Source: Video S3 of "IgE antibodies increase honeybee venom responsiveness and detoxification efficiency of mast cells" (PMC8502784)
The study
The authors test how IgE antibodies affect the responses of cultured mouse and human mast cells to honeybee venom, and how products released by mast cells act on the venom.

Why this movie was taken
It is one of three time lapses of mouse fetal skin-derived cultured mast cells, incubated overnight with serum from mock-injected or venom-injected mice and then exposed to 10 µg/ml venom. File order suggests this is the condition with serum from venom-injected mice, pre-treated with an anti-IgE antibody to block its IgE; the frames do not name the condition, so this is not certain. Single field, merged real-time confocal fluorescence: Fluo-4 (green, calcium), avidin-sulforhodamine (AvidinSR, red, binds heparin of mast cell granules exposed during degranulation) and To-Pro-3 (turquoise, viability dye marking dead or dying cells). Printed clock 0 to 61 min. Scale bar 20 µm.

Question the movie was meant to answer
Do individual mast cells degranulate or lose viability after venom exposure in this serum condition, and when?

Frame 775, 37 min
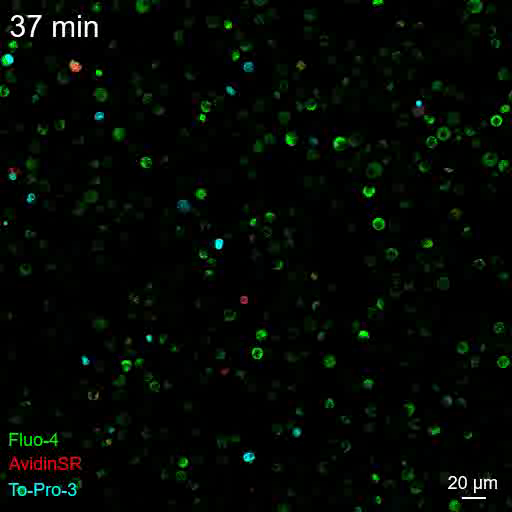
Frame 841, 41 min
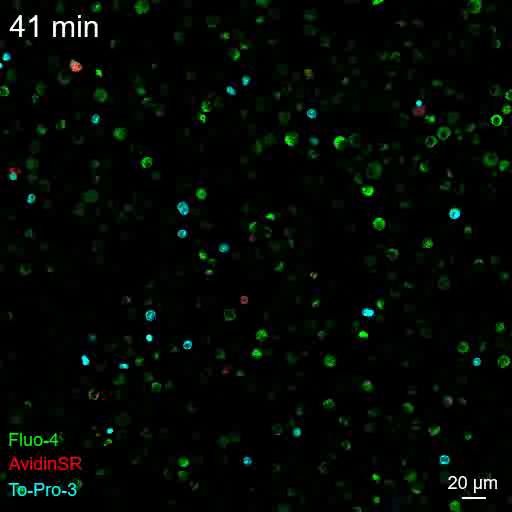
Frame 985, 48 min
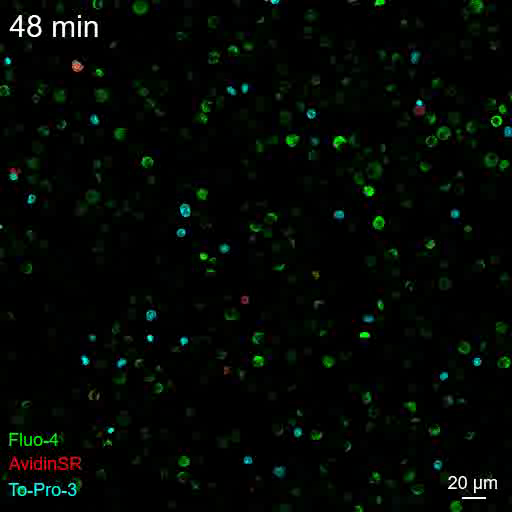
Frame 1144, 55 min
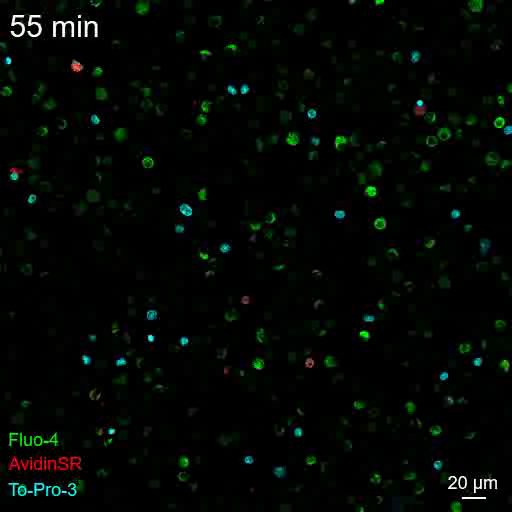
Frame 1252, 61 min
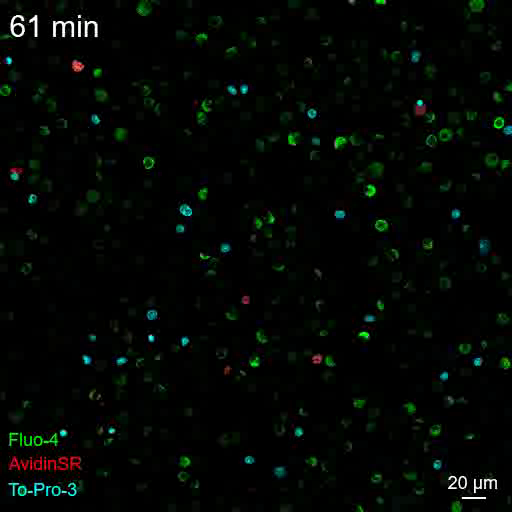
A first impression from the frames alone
Surviving cells seem to lose their dark Fluo-4 centre as the lysis wave passes, and one later regains it. The lower cell of the lower-centre pair keeps a clear rim through 37 min and looks filled at 38 min. The isolated ring cell further right keeps its rim at 38 min and looks filled at 40 min. Neither takes up To-Pro-3. The isolated cell shows a rim again at about 57 min. The left-to-right order matches the death wave, so this could be a sublethal calcium rise or brief membrane injury, with dye or calcium reaching the nuclear or granule region, followed by recovery. It would show that venom touched survivors as well as victims. A small change of focus or cell rounding is a serious alternative.

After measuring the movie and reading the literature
Some surviving mast cells lose their dark centre
In one movie of venom-treated mast cells, 15 of 52 surviving cells that could be followed became brighter in the middle around the time many neighbours died, and some later faded back; why is not settled.

First, what could not be shown. No z-stack, calcium-insensitive dye or venom-free movie is available, so cause and mechanism are untested. A contraction of survivors, which I first favoured, did not hold up: with a fixed threshold, 10 of 50 survivors shrank below 0.8x across the wave against 10 of 85 in sm5 (p = 0.22), and the relative-area fall also appears in cells that brighten centrally in quiet periods.

What is seen is narrower. The isolated ring cell rises from a centre/rim Fluo-4 ratio of 0.41 to 0.92 and later falls to 0.65; the lower cell of the pair jumps from 0.45 to 1.02. Both exclude To-Pro-3. Two ring cells on the upper left also fill, while one at the right edge does not. Across all trackable survivors, 15 of 52 brightened centrally by more than 30% from 30-34 to 39-43 min, against 3 of 85 in sm5; averaged images gave 14 of 50 against 1 of 85. Central signal then tended to fall again (24% of 46 cells).

Several measurements limit this. In other intervals sm5 reaches 11 of 87. A sliding step-up count was 22 of 78 in the early, settling part of the main movie and 15 of 47 in the wave. The window was chosen because of the finding, and cells are not fully independent. A strict ring-loss detector had too few rings to be useful.

The reader's left-to-right order is not supported. Deaths correlate with position (rho 0.66, 25 deaths), but 14 survivor onsets correlate with neither position nor nearest death time. The right-hand cell starts before the pair.

Whole-cell Fluo-4 barely changes, about 5% up in responders, so signal moves inward rather than greatly increasing. Rounding, tilting or a height shift of individual cells is the simplest account; a modest calcium rise remains possible. A field-wide focus change is unlikely, since fixed objects and neighbouring cells do not follow it.

The movie is Video S1 (PBS serum + isotype), not S3: it matches the first row of Figure 2A, and sm5 matches the anti-IgE row. The paper omits Fluo-4 there and calls this dose sub-cytotoxic; Figure S2 shows only phospho-flow.

The nearest paper, PMC3210454, already describes dye-excluding cells changing shape beside permeabilised ones under a pore-forming toxin. What remains new is a weakly explained example in mast cells with bee venom.

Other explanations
1. Sublethal calcium rise or dye entry into the nuclear/granule region, the reader's idea (about 25%). For: central rise 1.44-1.66x in 13 responders, timing near deaths, partial return. Against: whole-cell signal up only about 5% (9% relative to others), rim flat, no local match to deaths. Not excluded.

2. Ordinary spontaneous cell movement, with the excess due to chance, non-independent cells or choice of window (about 15%). For: up to 11/87 in sm5 and 22/78 early step-ups in main. Against: 15/52 vs 3/85.

3. A shared physical disturbance such as liquid movement near 34 min that moves loosely attached cells (about 7%). Against: smooth drift of about 5 px in the hour. Cannot be excluded for loose cells only.

4. Field-wide focus change, bleaching or display scaling (about 3%). Against: four of five fixed objects that could be judged keep similar sharpness (one, c3, only became bright later), global sharpness does not fall, neighbours differ.

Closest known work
PMC3210454 (opened in passages) is nearest: sublytic pneumolysin permeabilises some astrocytes within 20-40 minutes while dye-excluding cells in the same culture retract and change shape; actin-dependent, independent of calcium influx. Same: mixed deaths and shape change in dye-negative survivors, live imaging with a viability dye. Differs: bacterial toxin, adherent astrocytes, real controls. New here: only the mast cell and bee venom setting and a lost dark Fluo-4 centre with partial return; cause unshown.

PMC8260682 (opened in passages): review; sublytic cytolysins activate mast cells with calcium changes, higher doses kill. No such pattern in the passages read.

PMC7895973 (opened in passages): laser wounds in MCF7 cells, calcium recovery about 45 s, much faster than the minutes here.

PMC2365360 (abstract only): melittin and calcium metabolism in neutrophils.

PMC8502784 (opened): source paper, does not report it.

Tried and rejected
Contraction as the headline: rejected after a check (fixed-threshold area 10/50 vs 10/85, p = 0.22; relative-area fall also seen in quiet-window responders). Left-to-right survivor order: rejected. Strict ring-loss rate: too few rings. Sliding-maximum step-ups: 22/78 early vs 15/47 in the wave, does not isolate the wave. Field-wide focus or drift: not supported. Large calcium rise: whole-cell signal nearly flat. Eight literature searches found no bee-venom mast cell report of this, in openly licensed papers only.

